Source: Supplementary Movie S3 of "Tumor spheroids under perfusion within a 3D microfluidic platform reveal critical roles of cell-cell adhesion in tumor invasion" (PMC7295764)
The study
The authors embed spheroids made from a 1:1 mixture of human metastatic breast tumor cells (MDA-MB-231) and non-tumorigenic breast epithelial cells (MCF-10A) in 1.5 mg/mL type I collagen inside a microfluidic device. They compare spheroids with and without a slow interstitial flow (2.0 µm/s) through the gel.

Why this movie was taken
It is the no-flow control for looking at the MDA-MB-231 cells. Only the green channel is shown: MDA-MB-231 cells express EGFP. The MCF-10A cells in the same spheroid carry dTomato (red) and are not displayed here. Single panel, fluorescence on an inverted microscope with a 10X objective, at the middle plane of the spheroid. One image every 20 min for about 36 h; the field is 420 µm × 420 µm. Spheroids are about 100 µm across when made. Imaging starts about 2 h after the collagen has set. No clock or scale bar is visible in the frames supplied.

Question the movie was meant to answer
What do the MDA-MB-231 cells of a mixed spheroid do over time in collagen without flow, in position, shape and movement?

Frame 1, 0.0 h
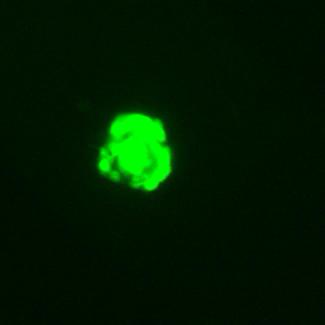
This spheroid pairs two breast cell types that hold together differently. MDA-MB-231 cells are mesenchymal-like: they have little or no E-cadherin, are rich in vimentin, and grip collagen through β1 integrins. MCF-10A cells are epithelial and bind one another strongly through E-cadherin. In other mixed aggregates, the more cohesive type tends to gather inside and the less cohesive type ends up at the border. In collagen gels, MDA-MB-231 cells usually invade as elongated cells, using actin protrusions, actomyosin contraction and matrix proteases, or as rounder amoeboid cells. Without flow, the movie tests what they do with only adhesion, matrix contact and self-made chemical gradients to guide them.

About 2 h after the gel set, the tumor cells are still confined to the aggregate. EGFP fills a compact body roughly 95 µm across, and no labelled cell lies clearly outside it. The cells at the rim are rounded, with no distinct protrusions into the collagen, so invasion has not visibly begun. EGFP cells occupy both the centre and the periphery, so they are not yet sorted outward. The dark gaps between them probably hold undisplayed MCF-10A cells, though saturation and out-of-focus light in the bright centre could hide more of these.

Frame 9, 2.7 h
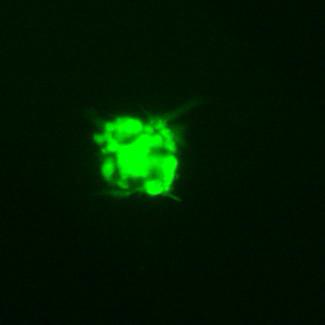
The outer MDA-MB-231 cells have begun probing the collagen, the first step of invasion, though no cell body has clearly left the spheroid. A thin process appears along the lower rim within the first 1.3 h. Most of the change comes after 1.7 h, when a faint process at the upper rim lengthens to roughly 50 µm and shorter ones extend from other corners. Their dimness fits slender arms holding little cytosolic EGFP, or arms partly out of focus. Actin polymerization probably drives them along collagen fibres while β1 integrins anchor them. They point in several directions, so there is no obvious shared guidance cue yet.

Meanwhile the smooth rim breaks into separate lobes and the dark gaps widen, suggesting that tumor cells are loosening and rearranging among the unseen MCF-10A cells. Some of the smallest lobes could be blebs. The bright core persists, so tumor cells still appear to occupy the interior and outward sorting is incomplete at best.

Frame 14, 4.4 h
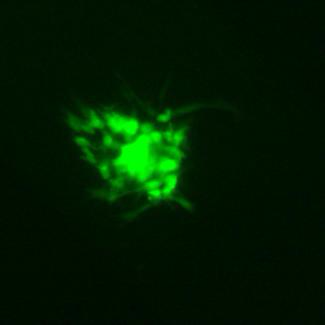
The MDA-MB-231 cells now go from probing to moving their bodies into the collagen. Between 3.0 and 3.7 h, rounded lobes on the upper-left flank become spindle-shaped cells pointing outward. By 4.4 h, that front has moved roughly 35-45 µm, while the opposite side has moved much less. Elongation with a leading process fits mesenchymal invasion: protrusions grip collagen, then actomyosin probably pulls the body forward. Dark gaps open behind these cells, but collagen and undisplayed MCF-10A cells look alike there, so full detachment is unproven.

At the upper rim, the long process reaches about 80-90 µm and curves, perhaps following fibres. A compact lobe at its base stands apart by 3.7 h and may be the body of the same cell. New arms extend upward and below the spheroid. Without imposed flow, the lopsided advance probably reflects local differences in collagen or cell arrangement. The bright core shrinks but persists, consistent with some tumor cells moving outward while others stay inside.

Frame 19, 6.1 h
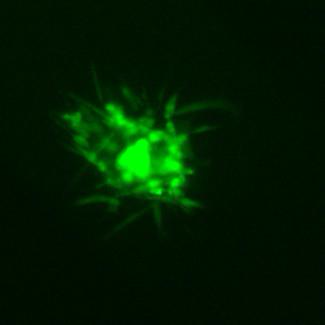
The MDA-MB-231 cells are now invading from nearly the whole rim, mostly by extending new arms rather than moving their bodies far. The upper-left front gains only about 10 µm, although a bright cell group behind it stretches outward. The lagging right flank sends out an arm from about 5.0 h, and arms of roughly 45 µm appear above and below by 5.4 h. This spread argues against a single dominant cue.

Arm growth is uneven: one below the spheroid gains about 20 µm within 20 min, then slows, while the long curved arm stalls. Fast actin-driven extension followed by adhesion and traction could explain this. The compact lobe beside that arm becomes a spindle pointing another way, so it is probably a separate cell, weakening my earlier suggestion.

The bright core persists beside a dark pocket ringed by EGFP cells, which may hold MCF-10A cells. Tumor cells therefore remain inside, and sorting is still incomplete.

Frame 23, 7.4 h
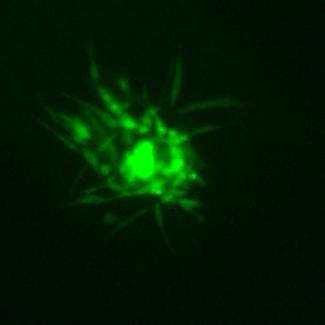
Some MDA-MB-231 cells now leave the spheroid as whole cells, most of them elongated but one of them round. The spindle at the upper rim nearly holds its place until 6.4 h, then shoots outward by 6.7 h and slows. Its tip gains about 50 µm over the interval, and a dark gap opens behind its tail. This burst fits rear adhesions releasing under actomyosin tension, although undisplayed MCF-10A cells could fill the gap. The neighbouring "curved arm" tapers at both ends and no longer visibly joins the rim, so it is probably a whole cell rather than an arm.

Below the lower-left rim, a cell hangs from the spheroid at 6.1-6.4 h, lets go by about 7.1 h and stands free as a round body with no leading process. It probably lost its grip rather than crawled out; in other collagen gels the round form of these cells is the poorly invasive one (PMC6853323).

At the upper left, a body-like swelling enters a thin process by 7.4 h, with elongated cells lined up behind it. They may be sharing a fibre or a matrix track opened by the leader. On the flank beside them, thin processes reach farther out while a bright body draws back roughly 20 µm, so extension does not guarantee advance.

The saturated core shrinks, consistent with interior cells dispersing or leaving focus, but EGFP cells remain around the dark pocket.

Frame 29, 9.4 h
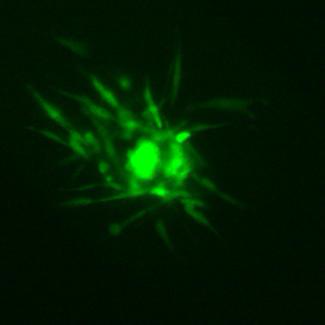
MDA-MB-231 cells are now leaving the spheroid individually, and rear release seems to set the timing. At the upper left, the leader's tip bends away by 7.7 h, its body follows, and by about 9.1 h it stands free, roughly 40 µm from where its body was. The cells lined up behind it stay put, which weakens my shared-track idea. Its dimness suggests that it is also leaving the focal plane.

Below the spheroid, an "arm" proves to be a cell: its tip barely moves while its rear pulls in 15-20 µm, as expected when actomyosin contracts against a gripped front. The round cell that dropped off nearby drifts about 13 µm farther out and comes to rest against that tip by about 9 h. It stays round, about 14 µm wide, with no process of its own, so it shows no sign of gripping the collagen. The curved cell moves outward with a forked front, perhaps testing different fibres. On the left flank, the bright body resolves into an advancing spindle and shorter cells left behind; separating neighbours seem likelier than division. New spindles also extend from the lagging lower-right flank.

A bright cell at the upper-right rim becomes compact, through contraction or possibly mitotic rounding, but no division is visible. The core has stopped shrinking, so many tumor cells stay inside.

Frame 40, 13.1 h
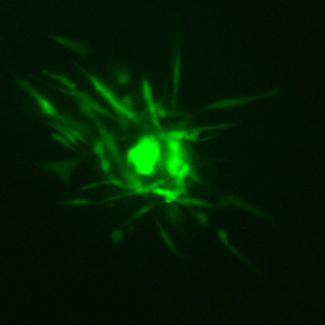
The MDA-MB-231 cells are now advancing in separate cycles: the front extends first, then the body catches up. At the lower right, a cell body behind a thin process compacts and brightens between 10.1 and 11.4 h with little movement. By 11.8 h the process has jumped about 40 µm ahead and the compact body has given way to two dimmer bodies in line. One stays near the rim; the other follows the process about 40 µm and stands free by 13.1 h. This could be a cell that rounded and divided while keeping its process, or two stacked cells coming apart, since two bodies lay in line here at 8.4 h. The outer cell's order of movement fits protrusion, adhesion, then actomyosin traction. The dim neighbour also moves outward, so the lagging flank is catching up.

The forked cell at the upper right resolves into one straight tip, probably because one branch gripped the collagen better. On the left, rounder cells become slender parallel spindles, perhaps along shared fibres, while a dim, many-armed cell appears beside them. The upper-left leader has paused and remains visible, so it has not left the focal plane as I suggested.

The compact rim cell gives way to EGFP stretched along the rim without resolved daughters, favouring re-spreading over mitosis. The core persists, still split by a dark cleft, so outward sorting remains incomplete.

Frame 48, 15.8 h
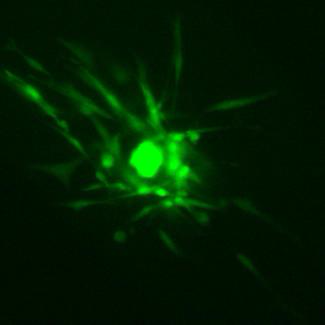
MDA-MB-231 cells on the left flank are now forming a single-file stream, probably along one collagen track. The bright front spindle advances about 25 µm, while the parallel spindles behind it collapse by 15.5 h into a line of cells about 150 µm long, reaching back toward the spheroid. Collagen aligned by traction or opened by proteases could guide them, so the shared-track idea regains support here. A short cell at the inner end appears to move back toward the spheroid, so tracks need not impose outward direction.

Movement remains uncoordinated. An upper-left spindle moves roughly 40 µm by 14.8 h, its tip arriving before its body, then stalls, while the former leader slips back slightly. The detached lower-right cell repeats its cycle: its front extends first, then its body moves about 45 µm, mostly after 14.5 h. At the upper-right rim, a compact body stands clear of its neighbours by 14.1 h but only elongates and rounds again in place, so detachment alone does not start migration.

A two-lobed cell beside the core becomes round, through rear retraction or mitotic rounding; no division is seen. The right and lower rims resolve into separate compact bodies, suggesting looser contacts, but the core and its dark cleft persist.

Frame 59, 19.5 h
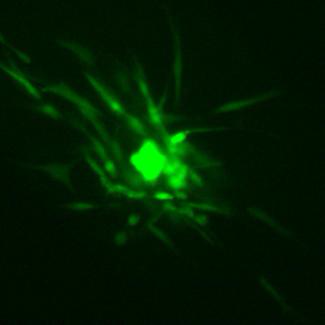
The MDA-MB-231 stream on the left flank splits, its cells moving in opposite directions along nearly the same line. The front cells advance until the leader reaches the field edge at about 18.2 h and probably leaves. The innermost cell instead reaches inward by 17.5 h, then draws in its rear, moving about 40-50 µm to join cells along the lower-left rim. It therefore runs the same protrusion-traction cycle in reverse. A shared collagen track may set the axis of movement while each cell's own polarity sets its direction, so the "stream" was a temporary alignment.

Elsewhere, the detached lower-right cell covers another 55 µm or so, and its neighbour about 35 µm. Below the spheroid, a spindle shortens into a round body around 18.2-18.8 h, through lost adhesion or mitotic rounding; no division is seen. The earlier rounded cell beside the core starts to elongate again without visible daughters, weakening the mitosis reading. The saturated core persists, but its right-hand cleft narrows, suggesting that interior cells are still rearranging.

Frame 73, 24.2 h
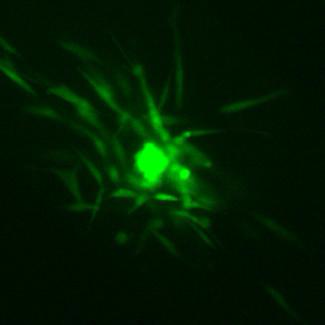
The MDA-MB-231 cells now change direction and shape near the spheroid more than they travel. At the lower-left rim, the line of cells breaks up by about 21.2 h: one cell swings an arm outward, another stays along the rim, and a third points away from the core by 22.5 h. Losing grip on a shared fibre and repolarizing along others could explain this, and it again shows that alignment here is temporary.

The detached lower-right cell gains only about 10 µm, so its earlier fast phase has passed. At the upper left, a spindle's swollen body shifts about 25 µm outward, as traction would produce. The compact upper-right rim cell thins and stretches while its long process gains no ground.

Below the spheroid, the two round cells have different fates. The one that had just compacted spreads a little by 19.9 h and is gone by 20.2 h, leaving no daughters in view. Loss of cytosolic EGFP when a dying cell's membrane fails would be this abrupt, but a quick move out of focus could look the same. The dimmer one, free since about 7 h, stays round and nearly fixed throughout, far too long for ordinary mitosis and more consistent with weak adhesion. A bright round cell emerges right of the core by 22.5 h, without visible division. The saturated core becomes blunter but persists.

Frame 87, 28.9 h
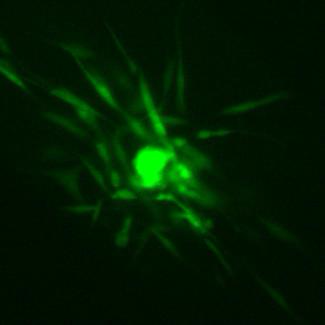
The MDA-MB-231 cells keep seeding the collagen from the rim, one cell at a time. At the upper-right rim, the cell that had stretched without gaining ground lets go late. Its bright rear knob holds until about 25.9 h while EGFP gathers into a body just ahead, then the rear comes forward, about 13 µm in all by 28.9 h, and a gap opens. This fits actomyosin tension overcoming rear adhesions. A compact body it had touched stays at the rim, so this was probably a separate neighbour. At the lower-right rim, bright cell material compacts by 25.9 h, then extends into an outward spindle by 28.9 h with no visible daughters, so re-polarization seems likelier than division. A thin spindle just beyond gains about 35-40 µm.

Direction remains reversible: the farthest lower-right cell now reaches about 20 µm back toward the spheroid, and a dim left-flank spindle also shifts inward.

Below the spheroid, the round cell appears to grow an arm, but this is probably a rim cell that moved roughly 35 µm outward and met or overlapped it. The round cell right of the core spreads again. The saturated core changes outline without shrinking, so many tumor cells still stay inside.

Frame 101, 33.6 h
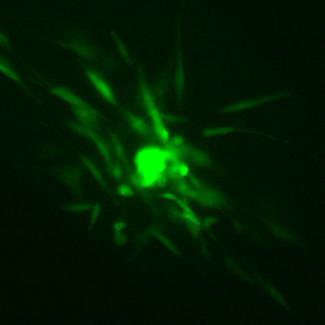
Many MDA-MB-231 cells now shorten or pause, while a few still travel, so invasion this late is intermittent. Two upper-left spindles lose their thin ends and become stubbier without moving their bodies far. This suggests weakened adhesion or contraction without net traction. The lower-left rim cell gradually compacts, and the cell right of the core rounds up again by about 32 h; no daughters appear, so reversible rounding still fits better than division.

On the lower right, the thin spindle moves another 30-35 µm outward, while the farthest cell still points inward. They come nearly end to end, probably along one collagen track used in both directions. The dim left-flank spindle moves roughly 30 µm inward and lines up with a cell near the rim.

Below the spheroid, the "arm" contracts by 30.6 h into a second body beside the round cell, supporting two cells in contact. The saturated core persists, so outward sorting stays incomplete.

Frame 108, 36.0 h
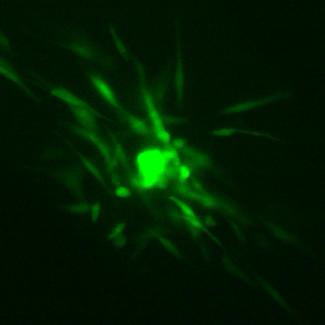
At the end of the movie, the MDA-MB-231 cells keep reshaping and pulling, but their outer front no longer advances. The outermost EGFP stays about 220 µm from the core through this interval, so motility continues without net spread in view. At the lower-right rim, a hooked cell pulls in its rear by about 12 µm and straightens by 35.0-35.3 h. A thin process about 40 µm long then stands out ahead of it along a line faintly visible earlier, perhaps a collagen track. Just above it, a broad, dim cell or cell group narrows and reaches outward, which suggests renewed polarization.

The nearer upper-right cell draws in its tail about 12 µm without its tip advancing, so contraction again yields little travel. Below the spheroid, one of the touching cells elongates by 36.0 h, so its compact state was reversible. The lower-left rim cell and the cell beside the core stay compact, without daughters.

A few cell tips lie about 250 µm from the core without imposed flow. The saturated core remains, next to a clearer EGFP-ringed pocket that may hold MCF-10A cells, so dispersal is extensive but sorting incomplete.

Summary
MDA-MB-231 cells leave the mixed spheroid mostly as elongated single cells. At 0 h they form a compact aggregate about 95 µm across, without distinct protrusions. By 2.7 h rim cells extend thin processes, and from 3.0-4.4 h bodies follow at the upper left. By 6.1 h arms project from nearly the whole rim, and from about 6.7 h individual cells detach. The front commonly extends before the body catches up, with pauses and sudden rear releases. This fits mesenchymal migration, in which actin-driven protrusions grip collagen through β1 integrins and actomyosin pulls the cell forward, although none of these molecules was imaged. Cells align temporarily at 15.8 h, then move in opposite directions along one line by 19.5 h, so a probable collagen track sets their axis but not their direction. Spread is front-loaded: the EGFP-occupied area roughly triples by 13.5 h and then stays level, and the outermost cells reach about 220 µm from the core by 21.5 h without a later gain. The saturated core shrinks until about 7.4 h, then holds nearly constant. After about 20 h many cells reshape, round up, stall or move inward, although some still travel. One bright rounded cell vanishes abruptly at about 20 h, by death or by leaving focus.

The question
Without flow, MDA-MB-231 cells spread from the spheroid into collagen on several sides, change from rounded to mainly spindle-shaped, and move individually and intermittently, sometimes back inward. The movie answers this clearly for visible behaviour in one plane: compare the compact aggregate at 0 h, arms at 6.1 h, separate cells at 13.1 h, and wide dispersal with a remaining core at 24.2 and 36.0 h. It answers only partly overall. MCF-10A cells are not displayed, so sorting between the cell types stays unresolved here; in a companion two-colour no-flow movie of another spheroid (Movie S1), an EGFP core persists within the image outline of a cohesive MCF-10A body while other tumor cells disperse around it. Cells leave the field or focal plane, which limits counts and distances. One spheroid without its flow partner cannot show what flow changes.

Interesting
1. Invasion is anisotropic, and the upper-left bias is already present by 3.4 h. At the end, about 10,000 µm² of EGFP lies more than 70 µm from the core at the upper left, against about 5,000 at the lower right and 3,000-4,000 on the other two sides. Initial cell arrangement, spheroid traction or gel setting may explain it. Confidence is high for this spheroid's pattern and low for the cause. Reflectance imaging of fibres, repeated spheroids and contractility inhibitors would test it.

2. Some tumor cells stay in a compact core while others disperse. MCF-10A contacts, confinement or a less motile subpopulation could retain them; the companion movie makes an MCF-10A shell plausible. Confidence is high that EGFP persists there, but low about the reason, because saturation and stacked cells hide detail. Two-colour confocal imaging, photoconversion of core cells, pure MDA-MB-231 spheroids and E-cadherin knockdown in MCF-10A would help.

3. Cells round up, and their fates differ. One drops off the rim by 7.1 h and stays round and nearly fixed for about 20 h before another cell meets it; others elongate again without resolved daughters; one compacts and then vanishes. At 11.8 h a compact body gives way to two, either a division or stacked cells separating. In other collagen gels, round MDA-MB-231 cells are the poorly invasive form (PMC6853323), so weak adhesion is a reasonable guess for the long-lived one. Confidence is high for the shapes and low for the causes. A nuclear histone reporter and a death marker with faster 3D imaging, plus integrin and ROCK perturbation, would separate lost adhesion, mitosis and death.

